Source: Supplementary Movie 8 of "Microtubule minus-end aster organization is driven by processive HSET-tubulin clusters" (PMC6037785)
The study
The authors mix purified microtubules with HSET (KIFC1), a human minus-end-directed kinesin-14 motor, and test how the motor affects the arrangement of microtubules, and what soluble tubulin and the grouping of several motors do to its activity. This is a cell-free assay in a sealed flow chamber.

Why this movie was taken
It tests motors grouped artificially, with no soluble tubulin added. EGFP-HSET was attached to quantum dots (QDots) through an antibody at three motors per dot (21 nM motor, 7 nM QDots). These complexes were mixed with preformed, non-growing microtubules made from bovine brain tubulin and stabilised with GMPCPP (1 µM tubulin in polymer), with ATP, at 37 °C. Magenta: microtubules (10% Alexa594-labelled tubulin). Green: motor-QDot complexes; overlap appears white. Single panel, wide-field fluorescence, 20× lens, one frame every 15 s, clock 00:00 to 30:00 min:sec. Scale bar 100 µm. The frames carry no construct label; full-length EGFP-HSET is taken from the movie's description.

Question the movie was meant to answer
Does the arrangement of preformed microtubules change over time with QDot-bound HSET, if so how, and where is the motor signal relative to the microtubules?

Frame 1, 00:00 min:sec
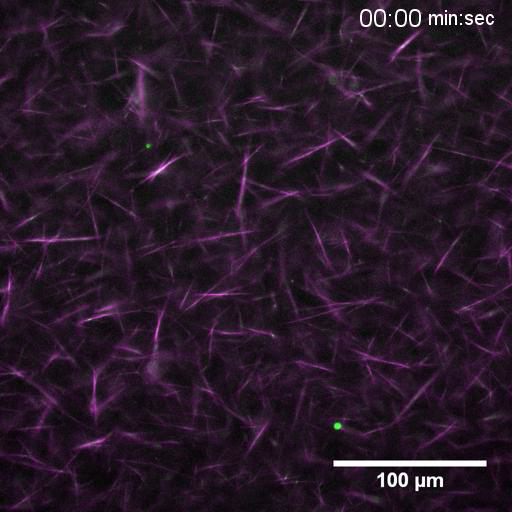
HSET is a kinesin-14 dimer. Its motor heads step toward microtubule minus ends using ATP, while its tail holds a second microtubule, so it can crosslink filaments, slide them and, in other assays, gather minus ends into asters. A lone HSET dimer mostly diffuses back and forth on a microtubule, and it becomes processive when several dimers act together (PMC13265731). Tethering about three to a QDot should therefore turn diffusion into directed travel: in this study's single-filament movie, HSET-QDots run one way along GMPCPP microtubules and stay at one end. GMPCPP stops these microtubules from growing, and no soluble tubulin is added, so any large-scale rearrangement should come mainly from transport and crosslinking rather than new polymer.

At the start, the microtubules form a sparse, disordered network with no shared orientation and no obvious asters. Many are probably already bundled: straight, tapered streaks reach roughly 20–50 µm, longer than typical single GMPCPP microtubules, and some splay or meet in V-shapes. Crosslinking therefore probably began before the first frame, since mixing precedes imaging. Motor-QDot signal overlaps some bundles weakly and unevenly, with brighter overlap along a few of them, but it has not gathered into shared foci. Two intense motor spots lie apart from prominent bundles and are probably aggregates. Filament polarity is unmarked, so minus ends cannot yet be identified.

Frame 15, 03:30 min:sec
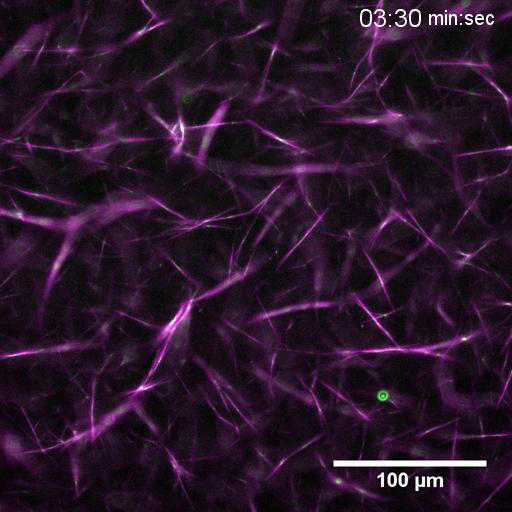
The QDot-bound motors are probably pulling the scattered filaments into a connected, coarser network. By 01:15 neighbouring short bundles have begun to meet, and on the left a shallowly curved bundle gains a side arm by 01:45. That junction persists as a branched, Y-shaped structure, with arms tens of micrometres long. Near the centre, separate bundles link into a chain well over 100 µm long. Fine filaments thin out and darker gaps open between bundles, as expected if existing polymer is being gathered; defocus exaggerates the width of some bundles.

A complex with several motors can hold two or more microtubules at once, so walking heads could slide, align and zip them together. Motor signal remains patchy along bundles but is now brighter at some junctions and convergence points, including a small knot of bundles in the upper left. This could be early minus-end clustering, but simple crosslink accumulation would look similar, and no clear radial aster has formed. During the first two minutes the whole field also slides one way by roughly 20 µm and carries the bright aggregates with it. That common movement is bulk flow, so the evidence for motor action is the changing contacts and spacing between bundles, and the aggregates seem not to organise the network.

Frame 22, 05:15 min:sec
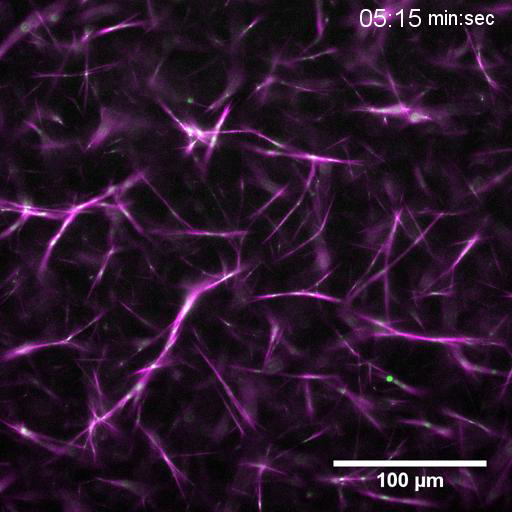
The QDot-bound motors are probably zipping loosely joined bundles into thicker cables and drawing nearby junctions together. In the long central chain, splayed strands close into one nearly continuous cable, and its lower end now meets several short bundles in a star-like junction. The upper-left knot moves toward the neighbouring oblique bundle, narrowing the gap from roughly 20 to 13 µm, while its arm toward the right links with another bundle. Without polymer growth, sliding and crosslinking by multi-motor complexes best explain this shortening and alignment, though drift could contribute.

Focus shifts between 04:00 and 04:30, so some sudden sharpening and brightening is optical; it also shows that the broad arm of the Y-shaped structure contains several branching bundles. Motor signal overlaps the knot, other junctions and patches along cables. Motor-rich convergence points fit early minus-end gathering, but with polarity unmarked they could be mixed-polarity crosslinks. The result is still a branched network, not separate asters.

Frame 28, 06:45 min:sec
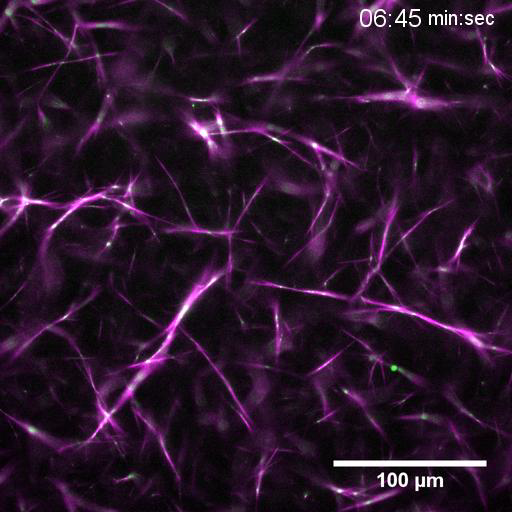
The multi-motor complexes are probably still zipping crossing bundles together and joining cables end to end, with the network now perhaps under tension. Right of centre, two bundles roughly 15 µm apart close their gap by about 06:00, then straighten into one cable of about 170 µm. Above it, three crossing bundles that enclosed an open triangle zip progressively from their crossing point, leaving a compact branched junction whose short stem meets the cable. Gradual closure of these angles fits crosslinkers pulling adjacent filaments into contact better than drift of the whole field. The long central cable also loses its upper kink, and the star-like splay at its lower end narrows, so that junction was not a stable aster.

Motor signal remains patchy along cables, with strong overlap at the upper-left knot and several junctions. The upper-right knot now has arms converging on a bright centre, a possible early pole, though unmarked polarity leaves this open. The network is coarsening and still connected.

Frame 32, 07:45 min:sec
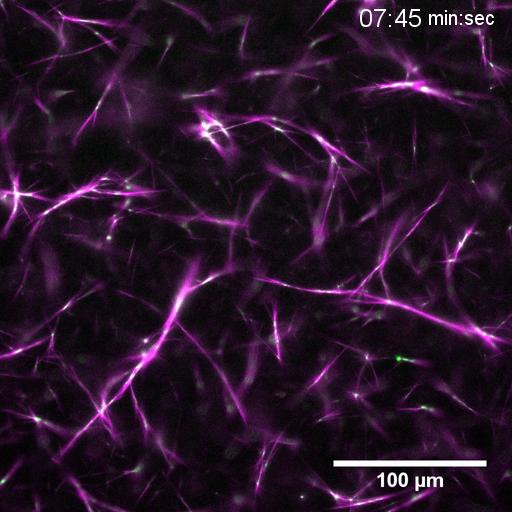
The multi-motor complexes are probably still compacting existing bundles, but the network is also swapping connections. On the long central cable, a short bundle that crossed it obliquely folds into line by about 07:30, as expected if bridging motors zip it down. The cable's upper end splits into a blunt stub and a thin strand that arcs toward the long cable on the right, narrowing the gap between them. On the left, the right-hand arm of the arched bundle swings away from the central chain after 07:00, leaving only a faint link. That fits crosslinks yielding under tension and the arm being pulled elsewhere, though a focus change around 07:30 sharpens some bundles and hides others.

Motor signal stays strongest where bundles meet: the left star-like junction, upper-left knot and upper-right knot. The upper-right knot now looks mainly like an elongated two-ended bundle, which weakens my suggestion of an early pole. The left junction keeps radiating arms and is the better candidate, but with polarity unmarked it could be a crossing of mixed-polarity bundles.

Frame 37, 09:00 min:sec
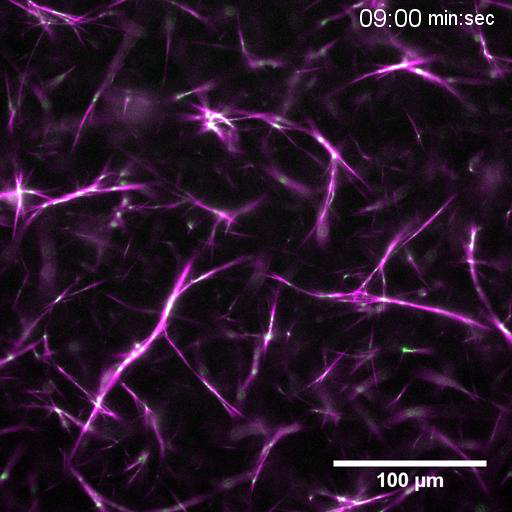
The motor-QDot complexes are probably tightening the network while weaker connections give way under tension. The long central cable loses its lower bow and a side bundle separates from it. Its thin upper strand no longer bridges toward the right-hand cable: the strand straightens and that cable's end retreats by roughly 10 µm, so the narrowing I described did not produce a fusion. The strand rising to the bundle above also fades by about 08:30, and that bundle draws into a compact, short-armed junction. Some linkages therefore probably fail where few motors share the load, although tilting out of focus could hide thin strands.

Joining continues elsewhere: two short bundles between the cables align into one of about 70 µm, and the arched bundle beside the left star closes its splayed strands. The upper-left knot becomes more compact, with short spikes radiating from a motor-overlapping core, so it is now another candidate pole. The upper-right bundle bends into arms meeting at its centre, partly reviving that possibility. Shared minus-end polarity remains unproven.

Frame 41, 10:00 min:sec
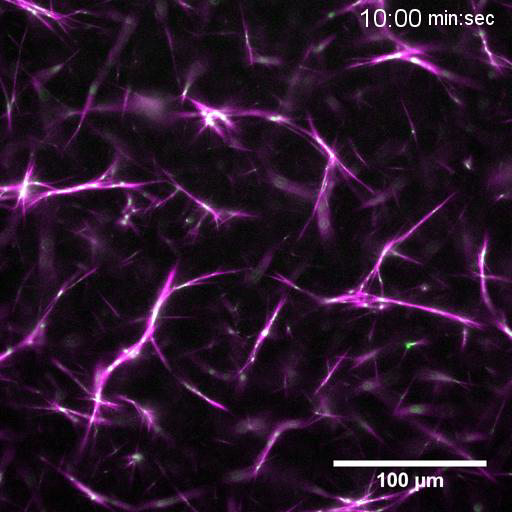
The central cable is probably being shortened from within by its motor complexes, because it folds into sharper bends instead of straightening. Its ends draw together from roughly 150 to 130 µm, its lower half steepens and kinks, and motor-overlapping spots gather into a bright patch near the bend. Sliding inside a mixed-polarity bundle could do this, as could pulling by attached bundles; tilt out of focus might add to the apparent shortening. As the cable moves, its long side strand stays attached at its base but begins to curve, and it looks thin between that base and its motor-rich outer part, so the strand has gone slack or partly left the focal plane. A thin connection to the far-left bundle also thins and gaps.

Zipping continues there: that bundle absorbs a short motor-tipped branch and becomes one continuous strand. The arched bundle straightens, draws closer to the left star, and its other end again nearly meets the central chain, so that earlier separation was not lasting. The upper-left knot captures a short neighbouring bundle while keeping its radiating spikes and motor-rich core, strengthening it as a candidate pole, though polarity remains unmarked.

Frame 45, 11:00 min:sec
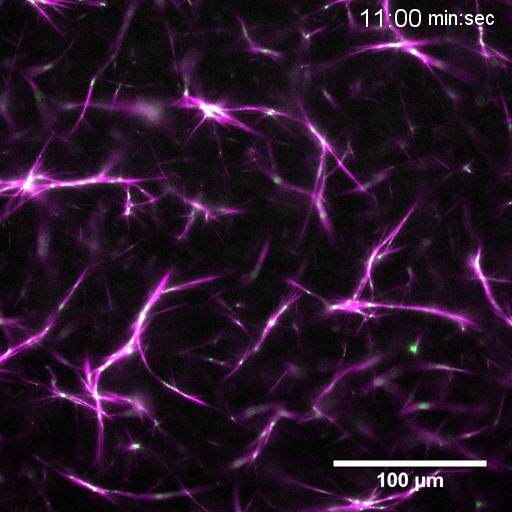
The motor-QDot complexes are probably condensing local junctions while the network keeps swapping longer links. The upper-left knot's open, motor-ringed core closes by about 10:30 into one compact focus with arms still radiating, and the left star's core also brightens. Both remain candidate poles, though compaction alone does not show that they hold minus ends.

Around these foci, the arched bundle's free end links to the small motor-rich cluster beneath it by 10:45, as the neighbouring chain shortens and loses its thin connection to that cluster; defocus may exaggerate that loss. The short bundle between the two large cables reaches the right-hand cable's thin end strand, and that cable's oblique branch shortens from roughly 90 to 73 µm, consistent with inward sliding or tilt.

The central cable's side strand bends into a smooth arc from its attached base, so it is still holding its load while its outer part, marked by motor signal, swings toward the cable's lower junction.

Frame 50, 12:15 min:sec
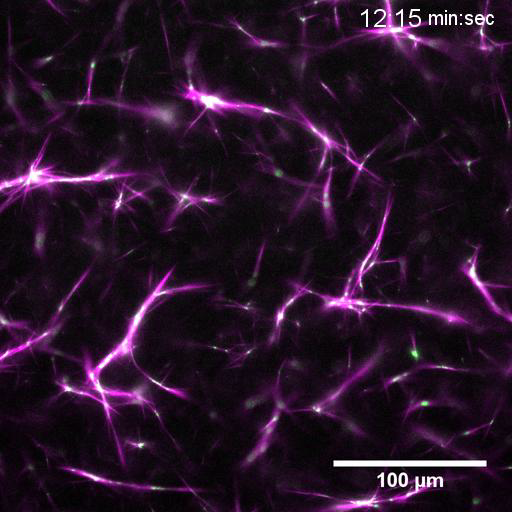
The motor-QDot complexes are probably reeling attached bundles inward while bundles under opposing pulls come apart. The arched link between the upper-left knot and the oblique bundle straightens as the knot's trailing splay folds into it, leaving one tauter cable. The two legs hanging from that bundle lose their lower meeting point and part by about 12:00, while its lower end forms an X-shaped junction with another bundle.

The short bundle between the large cables, about 70 µm long, breaks in two between 11:30 and 12:00. Its main part stays attached to the right-hand cable's end strand, kinks and is left about 40 µm long. The lost end is still there: a small fan with its own motor spot, across a widening gap and in contact with a neighbouring motor-spotted strand. The right-hand cable and that strand were probably pulling opposite ends of the bundle until its crosslinks slid apart. The right cable's oblique branch also zips its splayed tip and steepens.

Near the left star, the short chain compacts into a motor-rich centre with several arms. It is a new candidate pole, although crossed mixed-polarity bundles would look the same. The structures remain largely linked rather than resolving into separate asters.

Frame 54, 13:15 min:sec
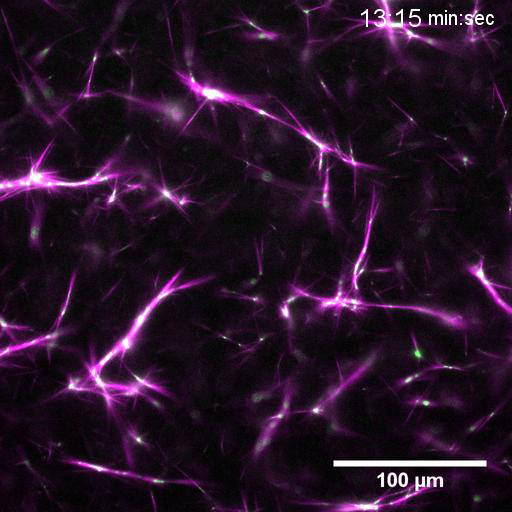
The motor-QDot complexes are probably compacting local structures and drawing attached arms onto existing junctions. The central cable's side strand keeps its thin, arched base through this interval while its motor-rich outer part swings down against the cable's lower junction, so the arm is being gathered without detaching. Bridging complexes at that junction could pull it in. The cable itself straightens and its two upper tips close together.

Near the left star, the small candidate pole moves toward the star's cable. Its two motor-rich spots close from roughly 18 to 12 µm as its longer arms fade, so filaments are probably being slid inward. The X-shaped junction on the oblique bundle narrows, and the short bundle beside the right-hand cable curls into a compact, motor-rich hook.

Between the large cables, the fan that broke off the short bundle and its neighbouring strand open into a V, with motor spots at the apex and on both arms. Motors holding filament ends together at the apex would give this arrangement, but whether those are minus ends remains unknown.

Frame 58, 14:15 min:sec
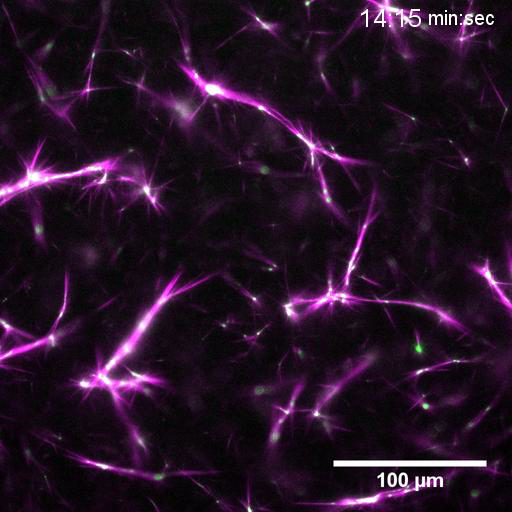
The motor-QDot complexes are probably now drawing small foci into larger structures, faster than connections are being lost. Near the left star, the candidate pole moves roughly 12 µm toward the star's cable, its two motor-rich spots closing further, while an arched strand persists between them. The adjacent motor-rich cluster also rises to the cable. This directional gathering fits complexes walking along bridging filaments and pulling their cargo, though it doesn't show that minus ends are converging.

The central cable keeps its length as the short arms at its lower junction fold inward, narrowing it from about 65 to 52 µm. The right cable's oblique branch swings its base onto the main junction, whose motor patches gather, and the hook beside it moves closer. On the oblique bundle, the two crossings near its lower end draw together and a hanging leg becomes continuous with them.

The isolated V loses one arm, and its two remaining motor spots close from about 15 to 9 µm while the filaments between them splay to one side. With no large cable attached, this small contraction suggests that a few motor-bearing bundles can focus on their own.

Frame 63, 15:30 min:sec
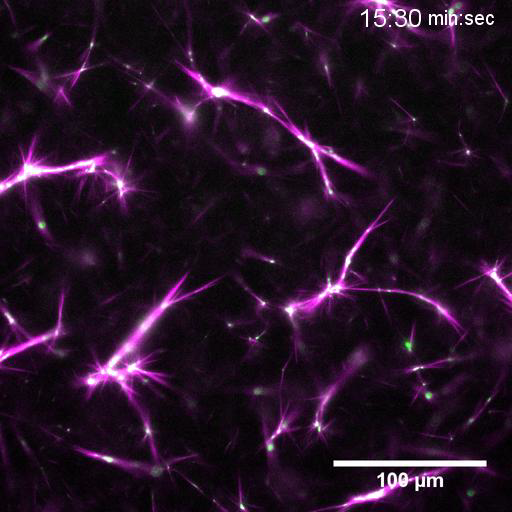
The motor-QDot complexes are probably reeling peripheral filaments into larger structures while sharpening some junctions into radial foci. Near the left star, the candidate pole moves steadily about 15 µm toward the cable's tip along their bridging strand. Its paired spots merge into one motor-rich centre with radiating spikes. This is now the most aster-like structure, but it remains tethered, and unmarked polarity leaves the identity of its centre open.

On the far-left bundle, the upright arm shortens from roughly 45 to 27 µm as its motor-rich spot reaches the junction, consistent with the arm sliding inward, though tilt could contribute. The central cable's lower motor spots draw closer while their arms fan out, and its hanging leg now nearly meets the bundle below. On the oblique bundle, small side arms zip into a cleaner two-legged fork. The right cable's hook folds into its adjoining arm. Focusing and bundling therefore coexist, with the large cables persisting.

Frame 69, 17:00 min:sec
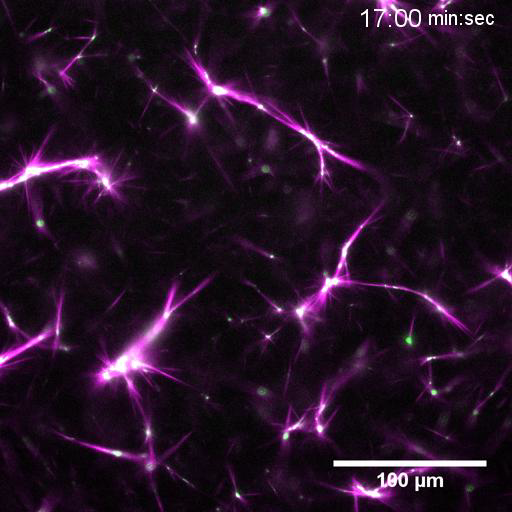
The motor-QDot complexes are probably contracting the large structures from their junctions, so that loose arms become motor-rich foci. At the central cable's lower junction, the separate motor spots crowd together step by step into one bright mass, its side arms fold in, and the cable shortens by roughly 12 µm. Because the cable also thickens toward that end, its filaments are probably being slid inward, though tilt may exaggerate the shortening.

The candidate pole near the left star keeps its radiating spikes as it moves about 10 µm inward, but the cable tip retreats ahead of it, so their gap closes only from roughly 23 to 18 µm. The oblique bundle's hanging leg shortens from about 34 to 21 µm and splays around its motor-rich end. Its longer leg now bends into a faint, defocused arc that meets the tip of the right cable's oblique branch, so these two large structures are probably still tied together. Below the right cable, two small motor-tipped bundles converge from about 34 to 23 µm apart as one's thin upward strand fades. Focusing is strengthening, but polarity remains untested and the cables persist.

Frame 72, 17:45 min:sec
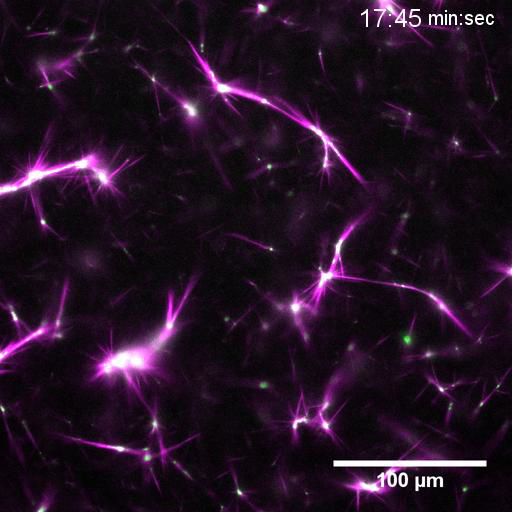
The motor-QDot complexes are probably still sliding the central cable's filaments into its lower focus. The span from that focus to the upper fork shortens steadily from roughly 44 to 35 µm, while the fork's two arms swing closer and the motor-rich mass stays compact. Tilt out of focus could exaggerate the loss, since the shaft is blurred.

The arc joining the oblique bundle's longer leg to the right cable's oblique branch is still present at 17:30 but hard to trace at 17:45, as the leg swings to a steeper angle. This link is probably giving way, although a focus change at the same moment sharpens the leg and may hide the arc.

Near the left star, the candidate pole resumes its approach to the cable tip, closing the gap from about 19 to 15 µm without losing its radiating spikes. At the right cable, the lower motor-rich focus rounds up but keeps its distance from the main junction, with the bundles between them splaying; a neighbouring motor-tipped strand draws toward it as it fades.

A short isolated bundle carries motor signal at one end throughout. That fits multi-motor complexes dwelling at clustered minus ends, though polarity remains unmarked. The main structures remain elongated and linked, so focusing is still partial.

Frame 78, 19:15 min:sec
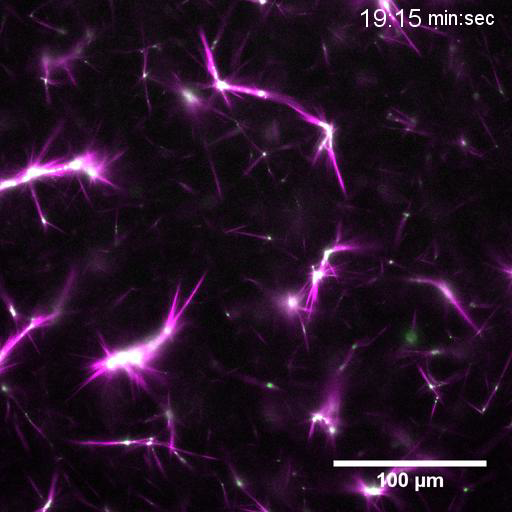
The motor-QDot complexes are probably still condensing junctions, while the right-hand cable itself is pulling apart. Its thin middle stretch, between the hub and the cable's outer half, fades from about 18:15 and is barely traceable after 18:30. A focus shift at that moment may hide part of it, but the hub also moves away from the outer half. The oblique bundle's longer leg and the right cable's oblique branch now end freely, with no arc between them from 18:00. The branch folds sideways into an arm on a motor-rich elbow, as expected once that pull is gone, and the elbow-to-hub span shortens from roughly 21 to 15 µm, consistent with inward sliding.

On the oblique bundle, the hanging leg shortens from about 20 to 11 µm while the longer leg swings toward it, a gradual zipping that narrows the fork.

The candidate pole near the left star now almost touches the cable tip, about 11 µm away, and the two motor-tipped bundles below the right cable join into one arch. The central cable's focus-to-fork span barely changes, so its contraction has slowed. Motor signal remains concentrated at junctions, but polarity stays unknown.

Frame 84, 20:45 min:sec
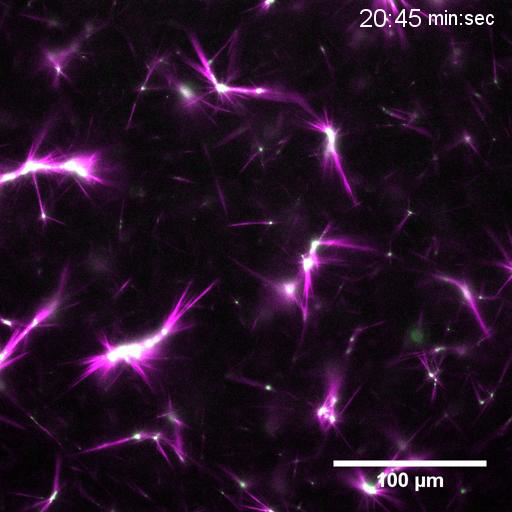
The motor-QDot complexes are probably completing mergers between neighbouring foci while long links give way. At the left star, the candidate pole runs into the cable tip: the two motor-rich centres close from about 11 µm to one elongated mass, with spikes still radiating from its end. The pole has therefore been absorbed rather than becoming an independent aster.

On the oblique bundle, the short hanging leg zips into the longer one, leaving a single leg below a compact junction that now bears radial spikes. Below the right cable, the arch crumples into a tight cluster of motor spots. In the right cable itself, splayed lower strands align into one straight leg and the elbow-to-hub span shortens to roughly 12 µm.

The right cable's outer half meanwhile moves about 20 µm farther from that hub, with no visible strand between them, supporting the earlier break. Nearby, a small crossing opens into a fan with motors at its apex, as minus-end clustering would produce, though polarity remains unmarked.

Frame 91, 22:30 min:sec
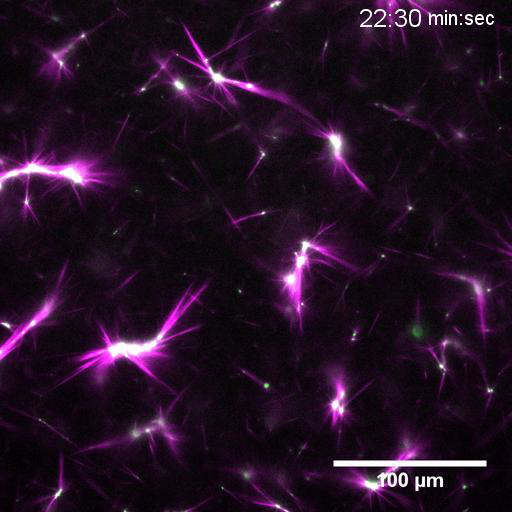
The motor-QDot complexes are probably still reeling side structures into the main bundles, each large cable shortening toward a motor-rich core with spikes radiating from it. At the right cable, the lower focus closes steadily on the hub, from roughly 21 to 15 µm, until it lies against the straight leg; the focus's long outward strand fades. Below the left star, a motor-tipped side arm shortens from about 33 to 23 µm, consistent with inward sliding, though tilt could contribute.

The central cable's core contracts by several micrometres while its arms spread into a clearer fan, as expected if filaments are held near one end and splay freely at the other. The oblique bundle's junction rounds into one motor-rich focus and its leg shortens. Its link to the upper-left knot instead straightens as the two cores separate from roughly 80 to 88 µm, continuing a slower widening from about 71 µm at 17:45. Bundles in that link may be sliding apart under tension, although other attachments could be carrying the cores.

One isolated bundle keeps motor signal at a single end, fitting end-dwelling complexes, but polarity remains unmarked.

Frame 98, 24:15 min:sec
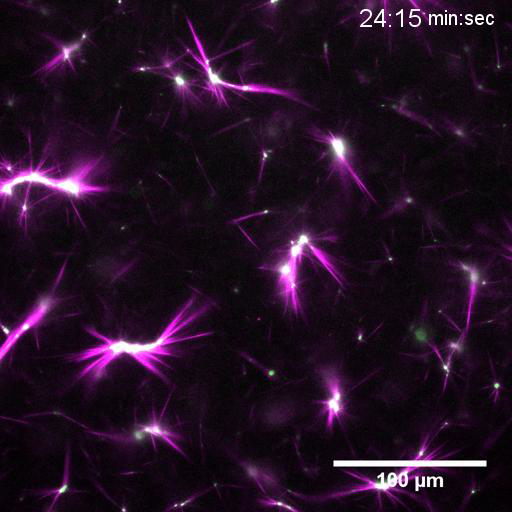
The motor-QDot complexes are probably still gathering filaments into separate, motor-rich cores, and the long link between two of them has now failed. The tether from the upper-left knot to the oblique bundle's focus thins near that focus, and by 24:15 a clear gap separates its tapered end from a spike-bearing focus. The two cores are slightly farther apart, about 93 instead of 87 µm, supporting my suggestion that this link was sliding apart under tension; defocus could still hide a few filaments.

The central cable's core stays about 25 µm long while its upper fork gradually opens into a broad fan. Filaments now splay from both ends of the core, as expected if their outer ends are free. At the right cable, the elbow's arm swings downward and gathers into one bundle, so both legs hang from a motor-rich apex. Below the right cable, separate motor spots merge into one mass.

These are aster-like fans, but several foci remain elongated or joined, and unmarked polarity leaves minus-end convergence unproven.

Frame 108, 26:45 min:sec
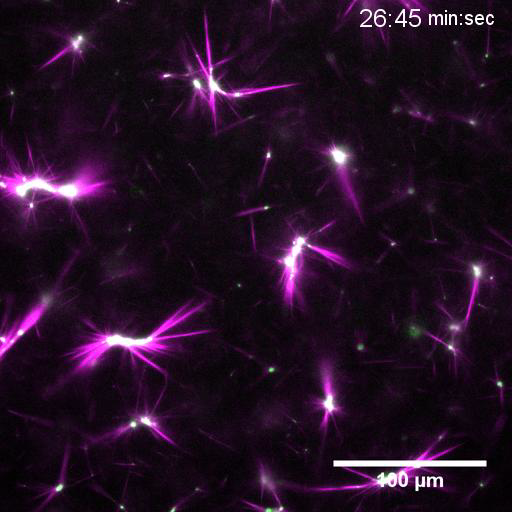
The motor-QDot complexes are probably still contracting the remaining elongated cores, with a detached arm now free to swing. The left star's two motor-rich ends draw together steadily from roughly 43 to 32 µm, and its motor-tipped side arm moves closer, consistent with filaments sliding inward within the cable.

The small focus beside the upper-left knot approaches it from about 22 to 11 µm, and the motor-tipped bundle beyond it follows, as expected if bridging complexes reel both in. The knot's former tether meanwhile swings away from the oblique bundle while the two cores stay about 93 µm apart, confirming the break. That bundle's focus becomes rounder.

At the right cable, the motor spots compact into a nearly continuous column, while the second leg pivots outward, so its earlier gathering did not align the two legs. The central core hardly shortens, perhaps near its limit. Motors remain concentrated in the cores with outer filaments motor-poor, fitting minus-end clustering, but polarity is still unmarked.

